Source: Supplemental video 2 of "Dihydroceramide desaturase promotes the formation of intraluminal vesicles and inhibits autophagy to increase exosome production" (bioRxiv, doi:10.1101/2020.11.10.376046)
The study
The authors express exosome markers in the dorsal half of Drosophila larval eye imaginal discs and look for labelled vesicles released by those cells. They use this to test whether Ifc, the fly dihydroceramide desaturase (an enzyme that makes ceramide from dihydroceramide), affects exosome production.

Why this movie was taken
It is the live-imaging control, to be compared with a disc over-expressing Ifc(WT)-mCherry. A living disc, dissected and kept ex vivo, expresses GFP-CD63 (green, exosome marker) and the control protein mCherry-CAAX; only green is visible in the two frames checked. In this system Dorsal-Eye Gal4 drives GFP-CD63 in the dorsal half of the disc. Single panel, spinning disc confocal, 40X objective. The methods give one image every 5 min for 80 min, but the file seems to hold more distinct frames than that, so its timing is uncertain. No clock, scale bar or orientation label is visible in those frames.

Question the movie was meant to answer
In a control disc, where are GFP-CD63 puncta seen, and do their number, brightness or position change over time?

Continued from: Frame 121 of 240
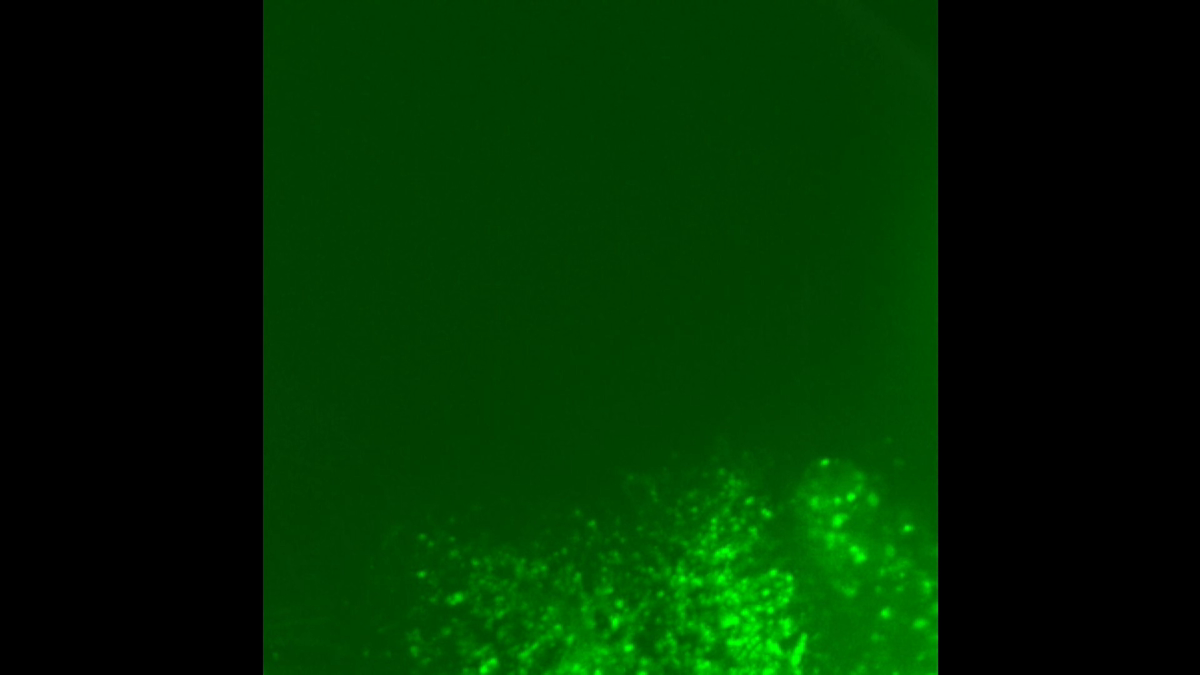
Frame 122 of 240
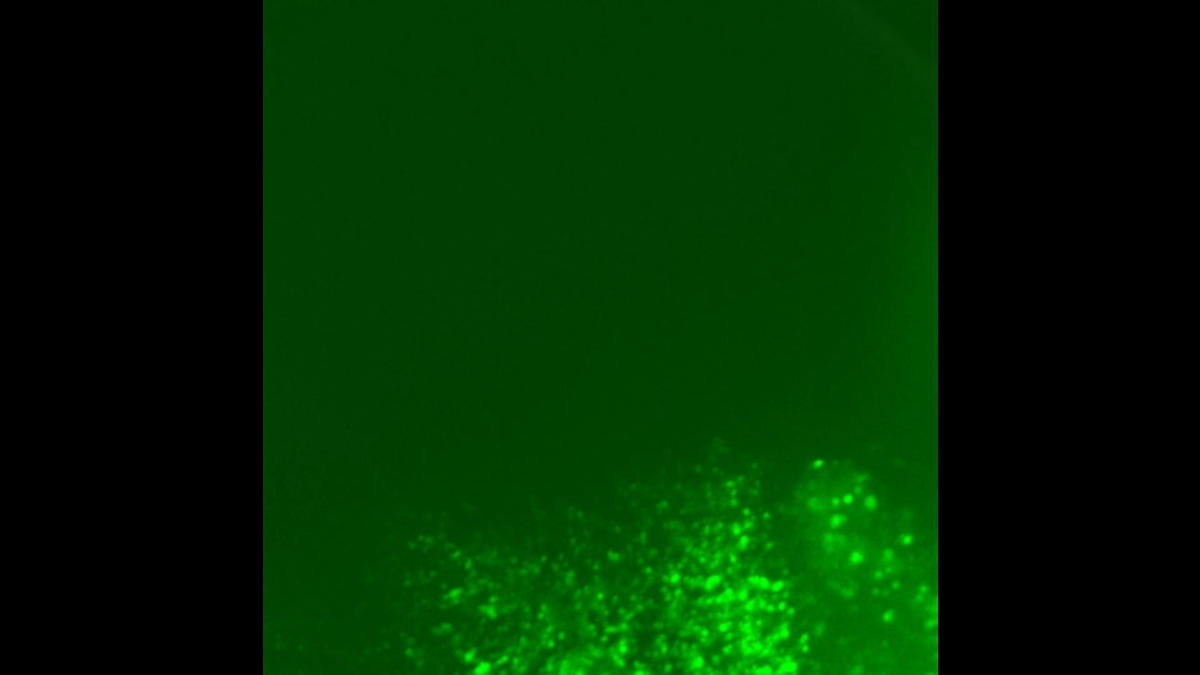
The producing cells have rearranged their GFP-CD63 compartments again in a sixth distinct image. The curved outline beside the haze has given way to short, roughly parallel rows of bright puncta, and the rod below it is gone. Neither was a lasting structure in this plane. The rows may be neighbouring endosomes clustered together, or compartments blurred by movement during exposure.

In the haze, the large compartments mostly keep their arrangement while shifting slightly toward the dense field, and the top one moves the same way by most of its own width. The outermost member of the row is brighter and sharper, so its earlier dimming was probably a focus change rather than degradation. Lower down, a touching pair now appears as one spot, through fusion, overlap or loss of one from focus. Neighbours shifted by different amounts, which fits slight tissue deformation as well as individual transport.

Past the haze, the dim puncta have faded a little further, and the spot far to the side is now only a weak pair. Beyond the dense border there is no new distinct punctum, so labelled material still shows no accumulation outside the domain.

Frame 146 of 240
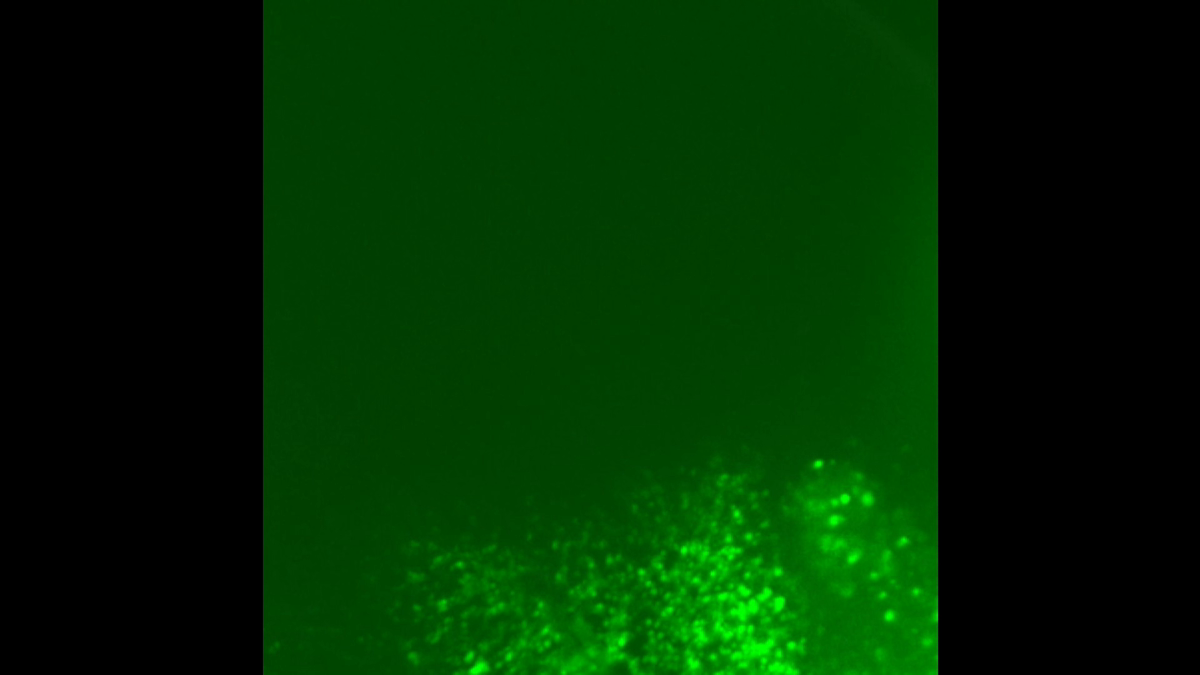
The producing cells have redistributed their GFP-CD63 compartments again, in a seventh distinct image. The parallel rows in the dense field have broken up into mostly separate, rounded puncta, so they were a passing arrangement like the earlier rods and curved outline. The haze compartments stayed round while the rows were present, so a jolt of the whole disc is a poor explanation for them. Chance clustering or local movement during exposure remains likelier. The edge of the dense field facing the haze has also drawn back, by about the width of one large compartment.

The large compartments in the haze are still recognisable. Several have moved slightly in the same direction while the top one and a lower one barely moved, again fitting mild tissue deformation. The innermost of the row has blurred and a diffuse patch below now resolves more clearly into two spots, more probably through small depth changes than fusion or fission.

A few very faint specks lie just past the haze, too weak to call secreted vesicles. Far to the side, the recurring spot has brightened again in the same place, which suits a stationary structure changing focus. Elsewhere beyond the domain, labelled material has still not accumulated.

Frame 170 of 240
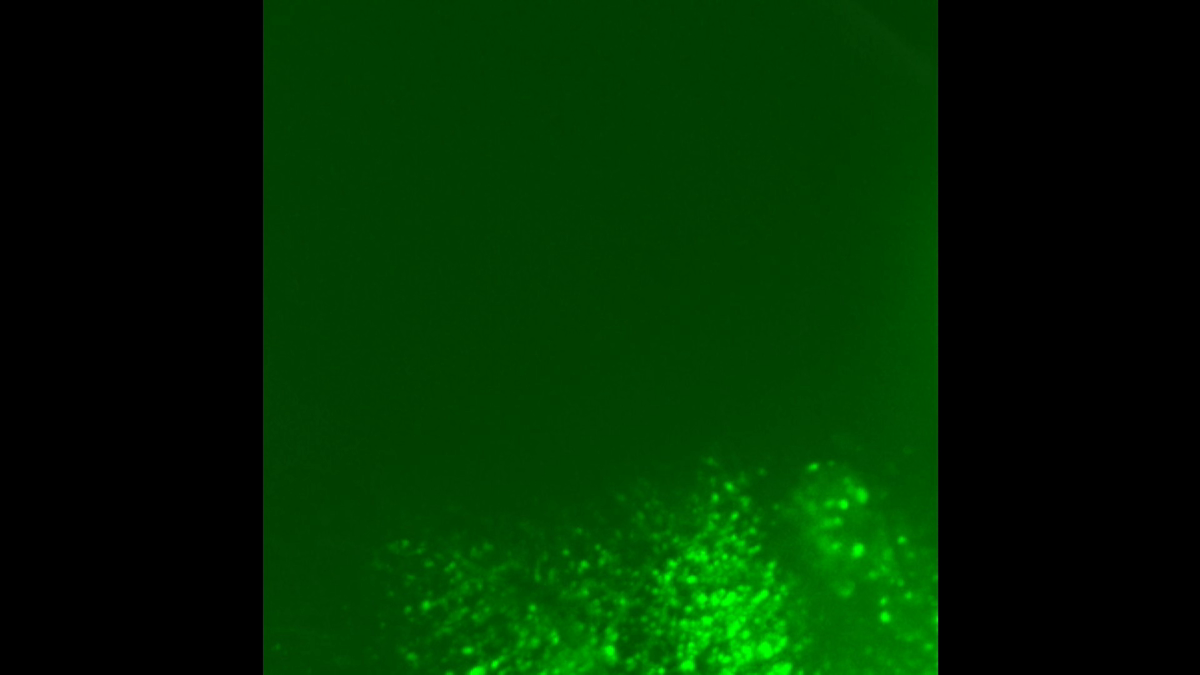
The producing cells have rearranged their small GFP-CD63 compartments again, in an eighth distinct image. The dense field now reaches slightly farther on the flank away from the haze, where a loose string of puncta, faint there before, has brightened and shifted outward, while its opposite edge has drawn in a little. Because both edges moved the same way, slight tissue drift or deformation is a better explanation than vesicles being released outward.

The large compartments in the haze remain recognisable but no longer move together. The outermost member of the row shifted toward the dense field and looks larger, while a compartment lower down moved slightly the other way. The top compartment and one in the middle dimmed. Mild deformation alone fits these opposed steps less well than before, so individual transport or rotation of the rounded structure probably contributes, with small depth changes altering brightness.

Past the haze only very faint specks persist, and the spot far to the side keeps its place. Elsewhere beyond the domain, labelled vesicles still do not accumulate.

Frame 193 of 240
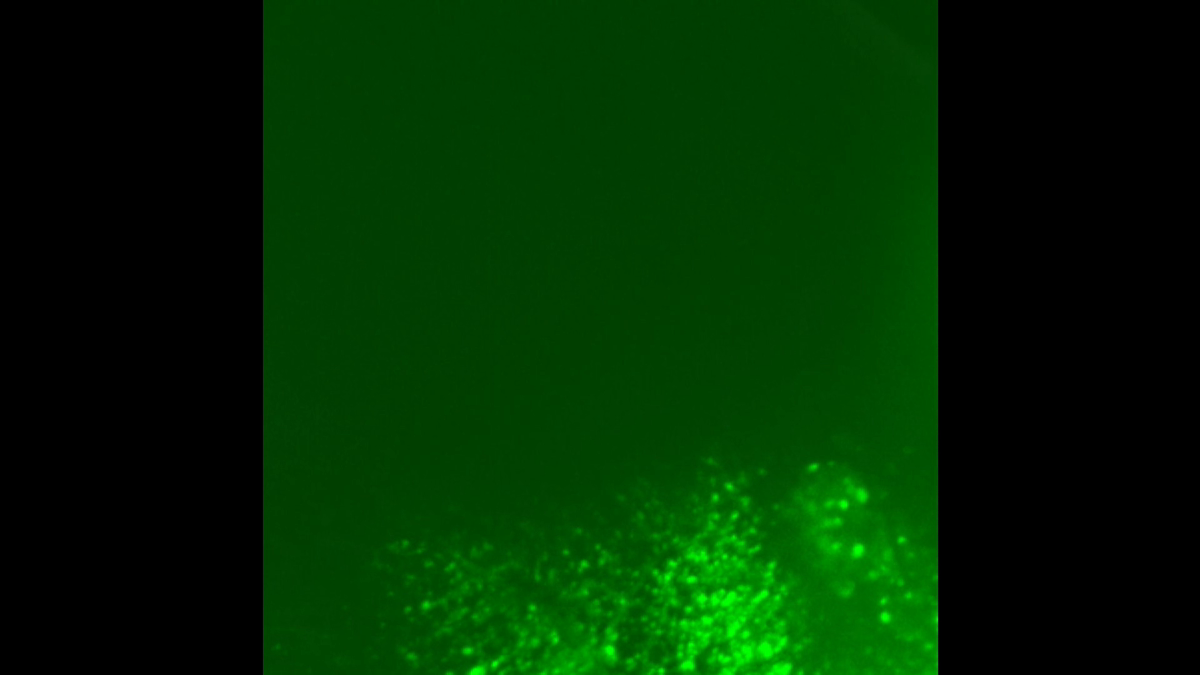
The disc shows no new GFP-CD63 trafficking over this interval. The small puncta in the producing cells keep the pattern of the eighth image, including the loose string on the flank away from the haze, and the large haze compartments and the very faint specks past them are unchanged too. This is almost certainly one acquired image held on screen, so it cannot show whether the flank's slight advance was lasting or whether the haze compartments are still moving in different directions.

The eight independent views so far still place nearly all detectable GFP-CD63 inside the presumed dorsal domain and the neighbouring haze. Outside lie a few transient candidates and one site far to the side that is labelled in every view, and so is a weak candidate for freshly released vesicles. That suggests little detectable release from this control disc, but a single focal plane sampled this sparsely would miss vesicles that are dim, fast-moving or lying at another depth.

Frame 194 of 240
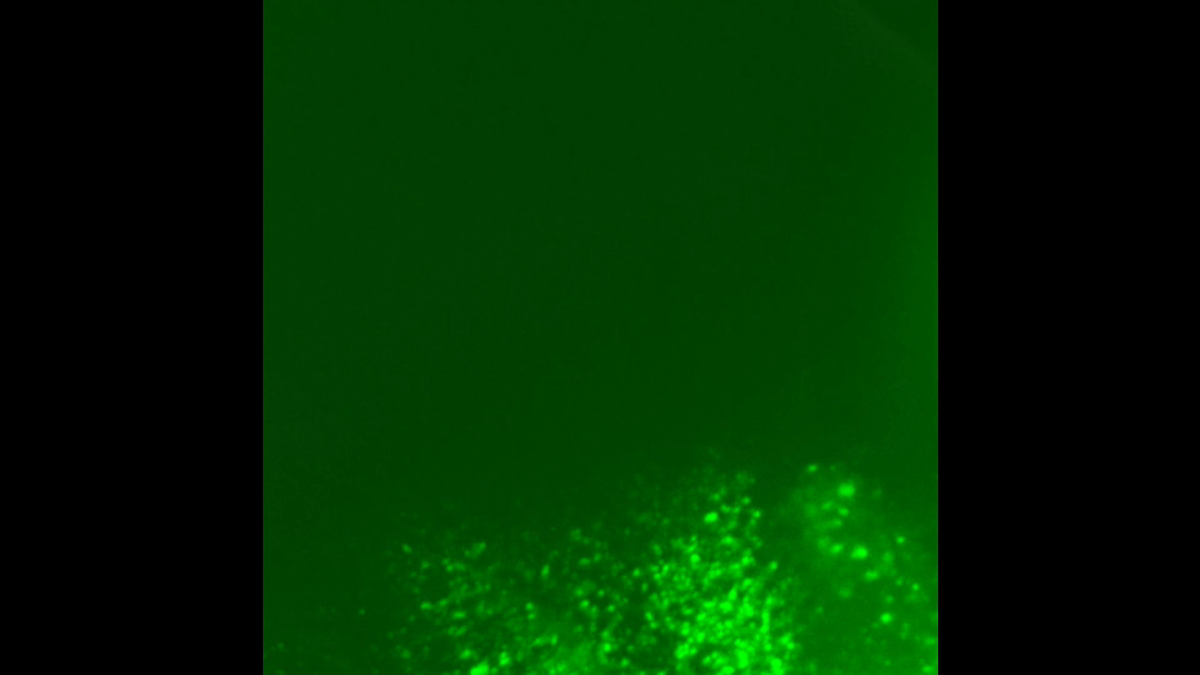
The producing cells have rearranged their small GFP-CD63 compartments again in a ninth distinct image. Near the tip of the dense field, one punctum now stands out as larger and brighter than its neighbours. It could be a late endosome or lysosome moving into the plane, or several vesicles clustered together. The outermost puncta at the tip have dimmed. On the far flank, part of the loose string has faded and the edge has drawn back some of the way, so its earlier advance looks like tissue movement rather than outward spread.

In the haze, the outermost row compartment appears to step toward the dense field again, while the top one dims and barely moves. Two such steps would favour local transport or rotation over drift of the whole disc. However, the bright spot now lies close to where a fainter neighbour sat, so fusion, overlap or a focus change could mimic that movement.

One new punctum lies just past the far flank. It is dim beside the domain but somewhat brighter than the spot the authors marked, so it is an equally good candidate for a secreted vesicle, though an outlying compartment of the flank itself is as likely. Farther to the side the recurring spot keeps its place, and labelled vesicles still do not accumulate.

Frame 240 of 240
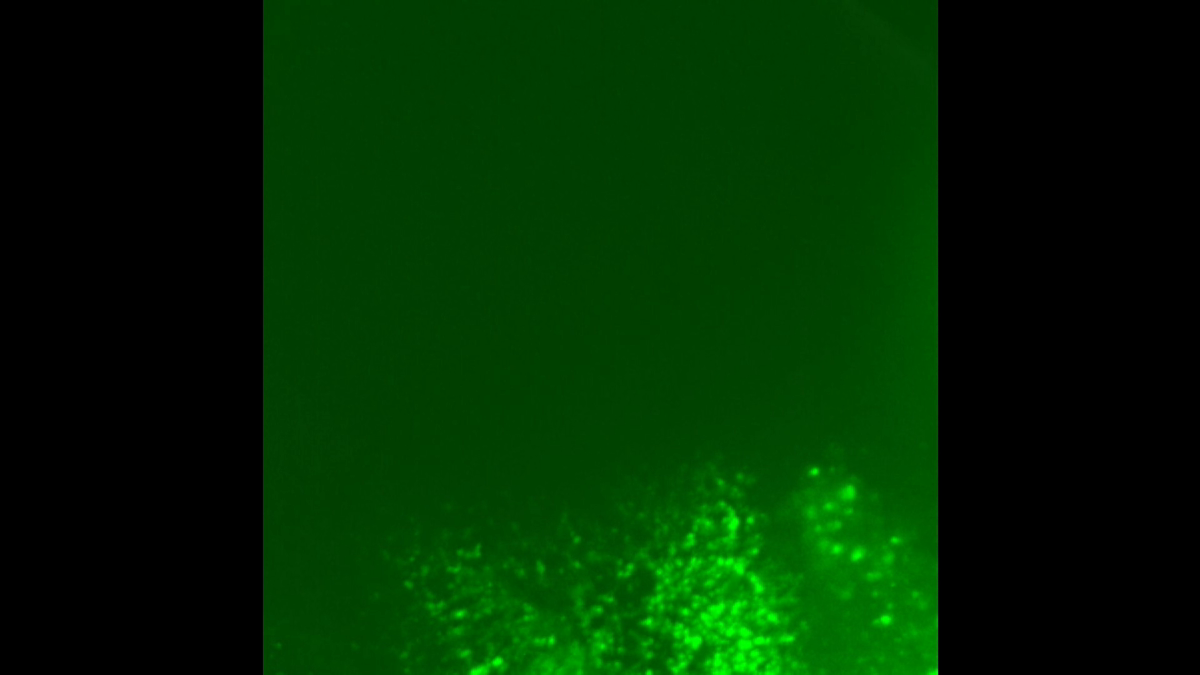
The producing cells of the dense field have redistributed their small GFP-CD63 compartments once more, in a tenth and last distinct image, while on the far flank several puncta are still recognisable in place. The large punctum near the tip of the dense field is gone, and a bright streak now lies nearby with a curved chain of puncta below it. These could be clustered or tubular endosomes, or compartments crossing the focal plane.

The large haze compartments keep their overall arrangement. The outermost row compartment no longer advances toward the dense field, while some lower ones shift slightly that way, so the earlier steps look more like local jostling or deformation than sustained transport.

The punctum just past the far flank has vanished, another transient candidate, whereas the spot farther to the side stays where it was. Across ten views, GFP-CD63 stays concentrated in the presumed dorsal domain and haze, changing mainly in local pattern, without visible accumulation outside. This suggests low detectable release in the control, but sparse, single-plane sampling cannot exclude secretion, and Ifc's effect requires the matched Ifc disc.

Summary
Cells in the presumed dorsal domain of this control eye disc load GFP-CD63, a tetraspanin, into vesicles, probably mostly endosomes and lysosomes. From other work, multivesicular endosomes either fuse with lysosomes or release exosomes at the plasma membrane; neither fusion step is visible here.

The file holds ten distinct views, starting at frames 1, 25, 50, 74, 98, 122, 146, 170, 194 and 218, each held for about 24 frames, so real intervals are uncertain. At each new view the small compartments of the dense field take up a new pattern, matching the previous one no better than chance, while the domain stays bright and ragged-edged. Puncta on the far flank are partly traceable, and the larger compartments in the neighbouring haze remain recognisable much longer. One faint spot appears far outside the domain at frame 25, is marked by the authors, and is gone by frame 50.

The haze compartments creep toward the dense field, the top one by about two of its own diameters overall, and the near edge of that field retreats similarly, so slow drift or deformation explains part of the motion.

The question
The movie answers this partly. GFP-CD63 puncta are concentrated in the presumed dorsal domain and adjacent haze throughout. Inside, their positions change with every new view, but their number and brightness do not trend strongly: I count about 280 puncta in the first view and 300 to 340 afterwards, and total signal rises about 6% at the first change and then stays within a few per cent, small enough for a focus shift. Outside, puncta are few: the marked spot in frames 25–49, another just past the far flank in frames 194–217 that is somewhat brighter, dim specks past the haze that are present from the start, and a site far to the side that is labelled in every view. The last two more probably belong to tissue than to fresh release. There is no accumulation, which suggests low detectable release in the control. In the one Ifc disc filmed for comparison, a spot outside the labelled tissue stays visible through all ten views, moving steadily, and the authors mark two more. One disc of each, few time points, one plane and no ventral-cell marker cannot measure secretion or establish Ifc's effect.

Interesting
1. The haze carries larger, longer-lasting compartments than the dense field. They could be late endosomes or lysosomes of peripodial or other cells, or clusters at another depth. I am confident of the difference, not of its cause. Z-stacks with a peripodial marker, Rab7 and LysoTracker would test it.

2. The spot in frames 25–49 has no trail and lasts one view, and it is no brighter than several unmarked puncta past the far flank. It could be a freely moving exosome, debris or a focus effect; my confidence that it was secreted is low. Imaging every second in volume, with a pH-sensitive CD63, which in cultured cells flashes when a multivesicular endosome fuses with the plasma membrane [PMC5839777], and a ventral membrane marker, could catch fusion and uptake.

3. Small compartments briefly form rods, rows and chains (frames 98, 122 and 240). These could be tubular endosomes, clusters on shared microtubules or motion blur. I am sure they are transient, but unsure what they are. Faster, higher-resolution imaging with and without microtubule depolymerisation would separate these.

